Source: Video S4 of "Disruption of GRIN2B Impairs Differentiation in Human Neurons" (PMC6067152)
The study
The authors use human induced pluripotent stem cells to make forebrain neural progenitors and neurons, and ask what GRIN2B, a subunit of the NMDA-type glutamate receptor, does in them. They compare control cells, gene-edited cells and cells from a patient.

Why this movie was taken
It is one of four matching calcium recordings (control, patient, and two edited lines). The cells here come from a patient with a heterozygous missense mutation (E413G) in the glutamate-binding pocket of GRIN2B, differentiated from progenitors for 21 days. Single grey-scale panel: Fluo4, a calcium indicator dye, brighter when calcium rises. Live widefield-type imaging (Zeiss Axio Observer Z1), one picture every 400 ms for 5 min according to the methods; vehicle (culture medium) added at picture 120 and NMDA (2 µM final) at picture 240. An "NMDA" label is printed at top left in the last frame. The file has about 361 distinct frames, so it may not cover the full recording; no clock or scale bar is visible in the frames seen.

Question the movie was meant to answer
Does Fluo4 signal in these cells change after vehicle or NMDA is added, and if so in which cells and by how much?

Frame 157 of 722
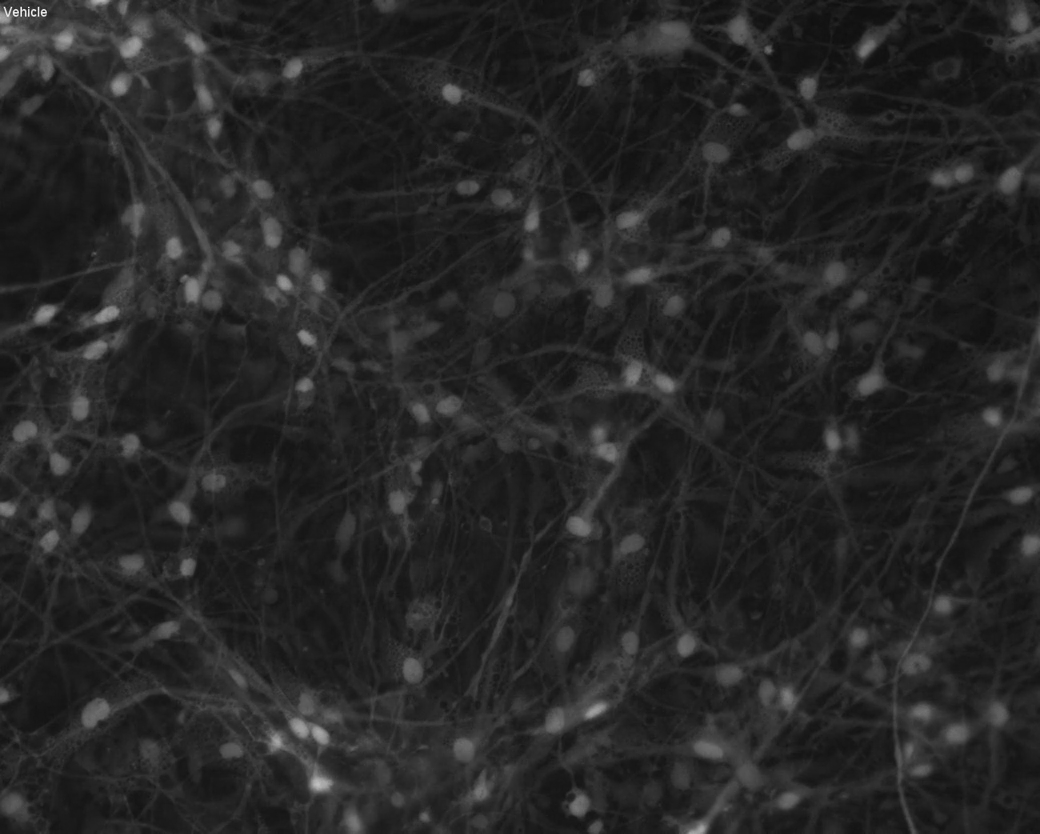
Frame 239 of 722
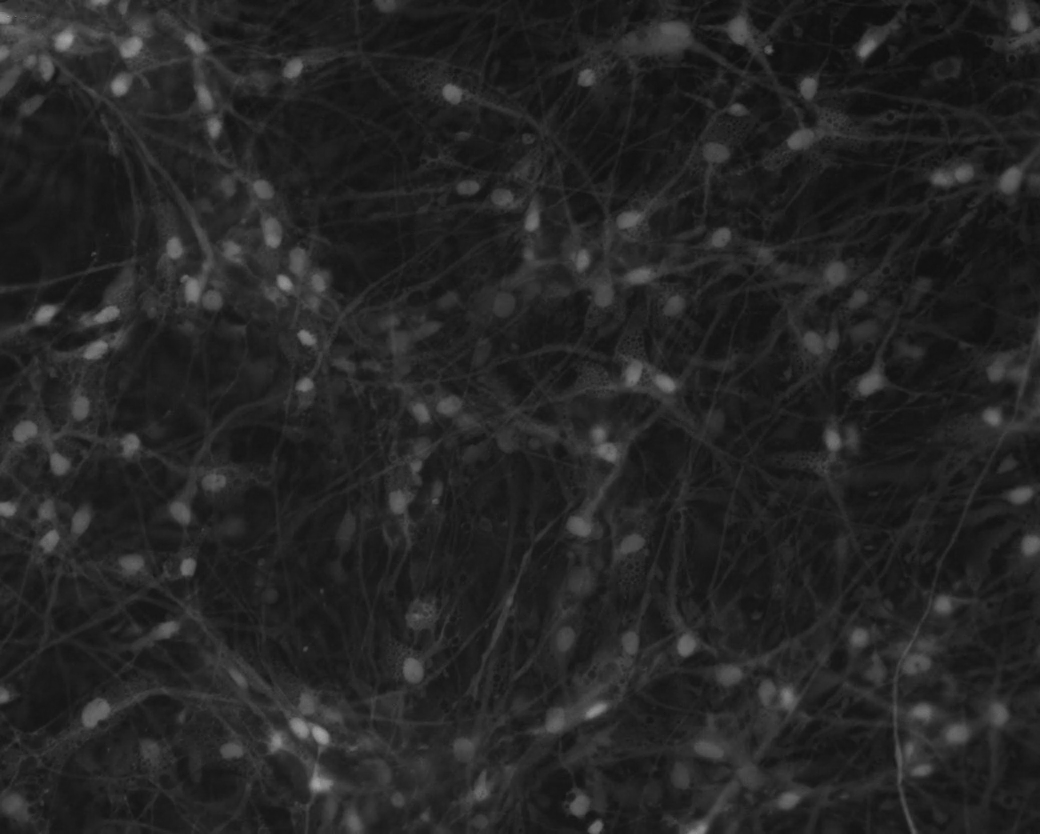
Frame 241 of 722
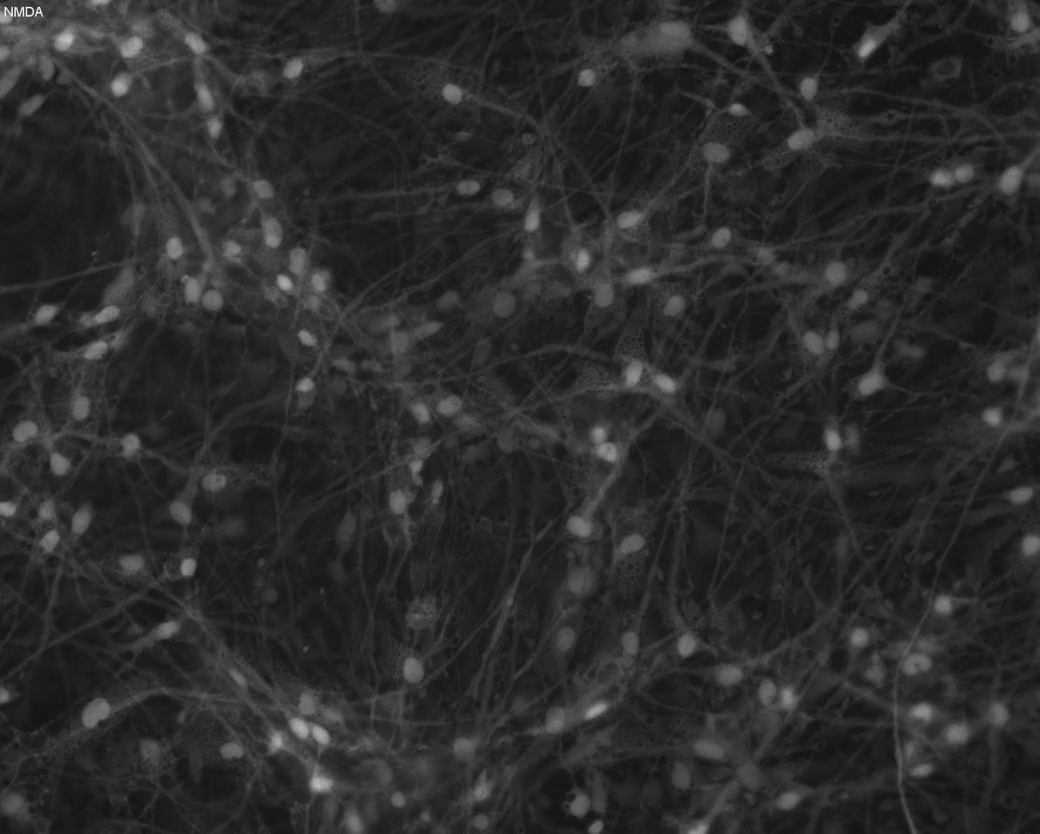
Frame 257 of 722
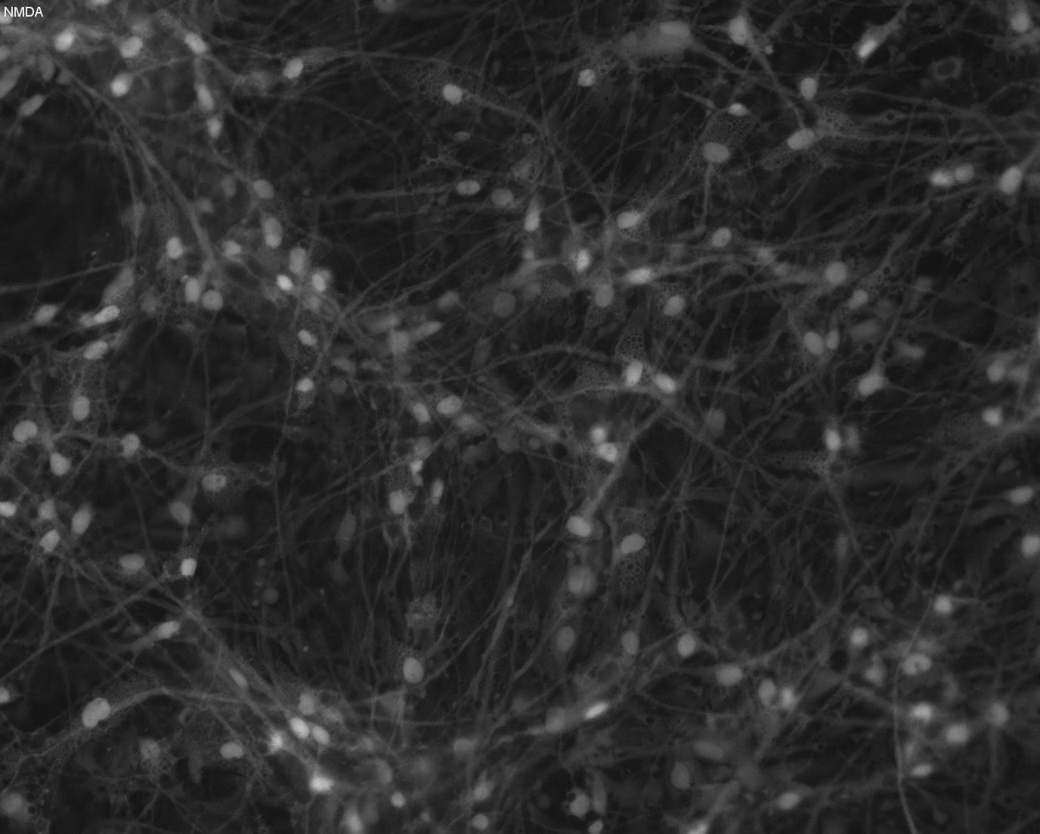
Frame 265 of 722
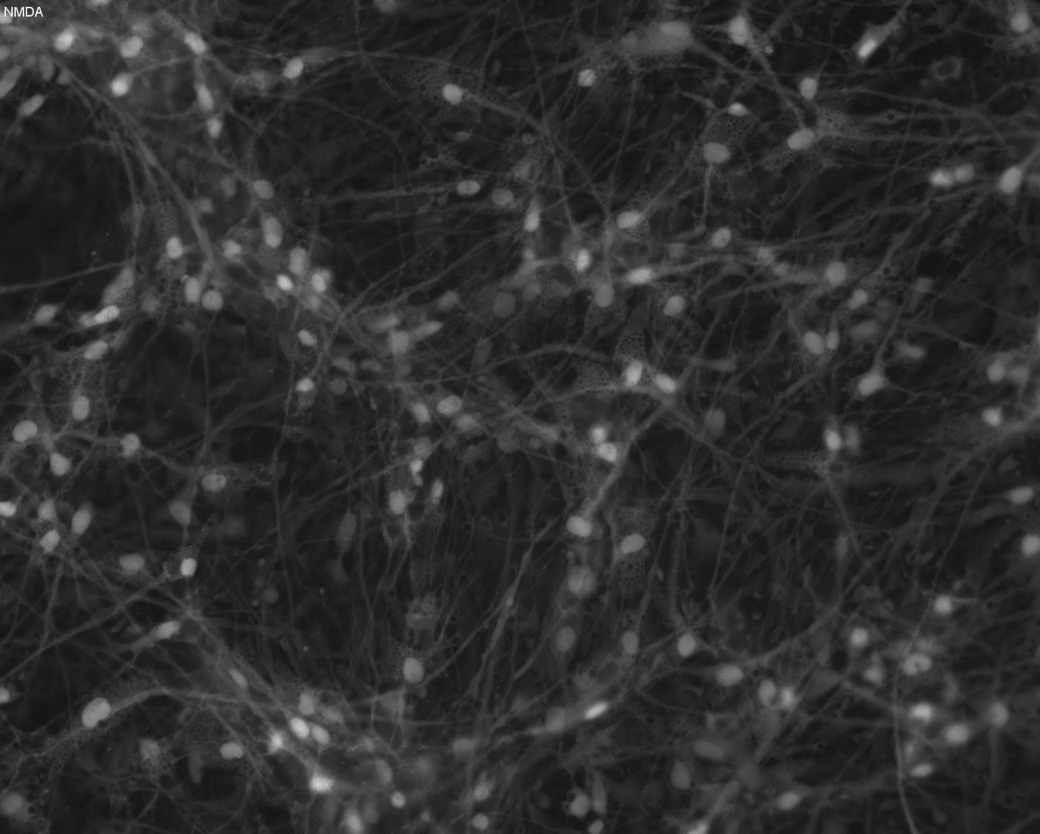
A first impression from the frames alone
A few bright neurons lose Fluo4 signal together just after NMDA, while their neighbours gain, and they do not recover. Seen: these somata are among the clearest in the area through frame 241, are clearly dimmer by 247, and stay dim to 721. The pear-shaped soma fades with its process and the branch it feeds. Neighbouring somata, including one beside the spindle-shaped cell, brighten in the same frames. My notes mention a small minority that dimmed but not that the loss is abrupt, lasting and neuron-wide. Inference: NMDA could have driven inhibition or hyperpolarisation in tonically active cells, or damaged cells could have leaked dye. A small focus change after the addition could also dim cells in one layer and reveal others. That last option matters because it would add error to the soma-by-soma NMDA gain and weakens my earlier dismissal of focus shift.

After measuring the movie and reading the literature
Neurons' fading mostly began before NMDA
Two of the three neurons said to lose calcium signal when NMDA arrived had been fading long before it and then levelled off; only one truly drops at the addition, and losing cells are no more common then than before.

What cannot be tested comes first: with one dye and no blockers, the cause of any dimming here is undecided. What can be tested is whether named neurons drop together at NMDA. One of three does.

The pear-shaped neuron lost about 35% of its signal before NMDA, and its fall halted when NMDA came. The soma on the right side did the same and stayed level. The pear's stem also faded beforehand, while signal at its fork and right arm rose. This meets the first reader's own refutation test for these cells. The spindle-shaped soma is different: it steps down 8% at the addition, beyond anything in its own baseline, and ends about 25% lower. It was already falling after vehicle.

The neighbours do gain: 147 of 160 somata rise more than 10%. Only six fall more than 10%, against 7.5-36% of somata in equal windows before NMDA, and two of the six later recover. Four step down at 241, the usual baseline number, while 36 do so at vehicle. So there is no excess of losers in this movie.

The loss probably looked abrupt because a background flash lifts the picture at 241 and fades, as with vehicle, so flat cells look bright and then dim while neighbours climb. That is inference. Earlier fading is not special to these cells: 66% of somata faded before NMDA. What marks them is that they do not gain.

Focus fits poorly: the named cells barely change in edge sharpness and the pear's integrated light is steady. Against me, two of six losers sharpened by over 20%, and across the field sharpness change tracks response, so a small shift elsewhere is not excluded.

Also against me, two of five other movies do show excess dimming after NMDA: control progenitors (mmc2, 68/125) and mmc7 (36/137). Most of those cells recover, and they lie in fields that respond weakly at first. The paper's Fig. 2G shows the progenitor dip as an average. Whether the spindle cell shares that behaviour is untested.

Figures 2 and 6 plot averages only, and each cell's minimum is used as F0, so losers are not shown. The nearest paper opened is the source itself; PMC8661903 also averages cells. What remains new is one cell's drop, which is little.

A side point for anyone comparing lines: by eye, Videos S5 and S6 match the Fig. 6A columns labelled LOF and RD, opposite to their titles.

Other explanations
MISSING TESTS FIRST: no NMDA blocker, GABA-A blocker, calcium-insensitive dye, membrane-integrity dye or z-stack exists, so cause cannot be decided.
NMDA-DRIVEN INHIBITION / CALCIUM REMOVAL (about 15% for the spindle, about 1% for the other two): for, spindle step; losers in excess in mmc2 and mmc7. Against, no excess here, and vehicle also makes cells step down (36/160 here; 19/137 in mmc7).
ADDITION ARTEFACT (flow, dilution, glare; about 20% for the spindle): for, many cells step at vehicle. Against, the spindle rose 4.6% at vehicle.
FOCUS SHIFT (about 7%): named cells do not blur (spindle 0.160 > 0.151 is slight softening); for it, two of six losers sharpen by over 20%, and sharpness correlates with response across the field (rho -0.49), though a rising soma can lower this index by haze or by brightening itself. Autofocus ran every 30 pictures.
DYE LEAK (about 10% for the slow early fall, about 3% as an NMDA effect): a steady fall fits; the fall stopping at NMDA does not.
BACKGROUND SUBTRACTION: responder haze raises background by up to 9 units (right cell) and can exaggerate a loss; only 4/160 are >3% down in raw signal, including by trace the spindle (127 > 116).

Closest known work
PMC6067152 (opened) is nearest: same recording; mean NMDA rise, patient pre-NMDA decline (Fig. 6B) and an NPC mean dip after NMDA (Fig. 2G). Left over: one spindle-shaped cell that steps down in the patient movie, and per-cell loser counts.
PMC8661903 (passages opened): iPSC-derived neurons, Fluo-4, per-cell signals averaged and normalised to baseline; slower sampling; no losers mentioned in passages seen.
PMC2835761 (passages opened): spontaneous fluo-4 spikes in SCN, with bleaching limiting observation; no NMDA loss test in passages seen.
PMC7017226, PMC9140167, PMC12745381: search openings only, not opened.

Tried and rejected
Focus shift: rejected for the named cells, not fully for the field. Lateral drift: negligible. Saturation: no core above 250. Group loss: sliding loser test and step test, no excess here; the same loser test does find excess in mmc2 and mmc7, so it can detect it. Low response linked to spontaneous activity: 4/13 vs 18/147, Fisher p=0.08, not relied on. 'Oscillations silenced by NMDA': among cells fluctuating early, those still above threshold in the first post-NMDA window were 0/24, 1/162, 1/30 and 4/26, but already 14, 102, 15 and 12 in the vehicle window, so selection and dye saturation confound it. One script crashed after partial output; redone in a check.

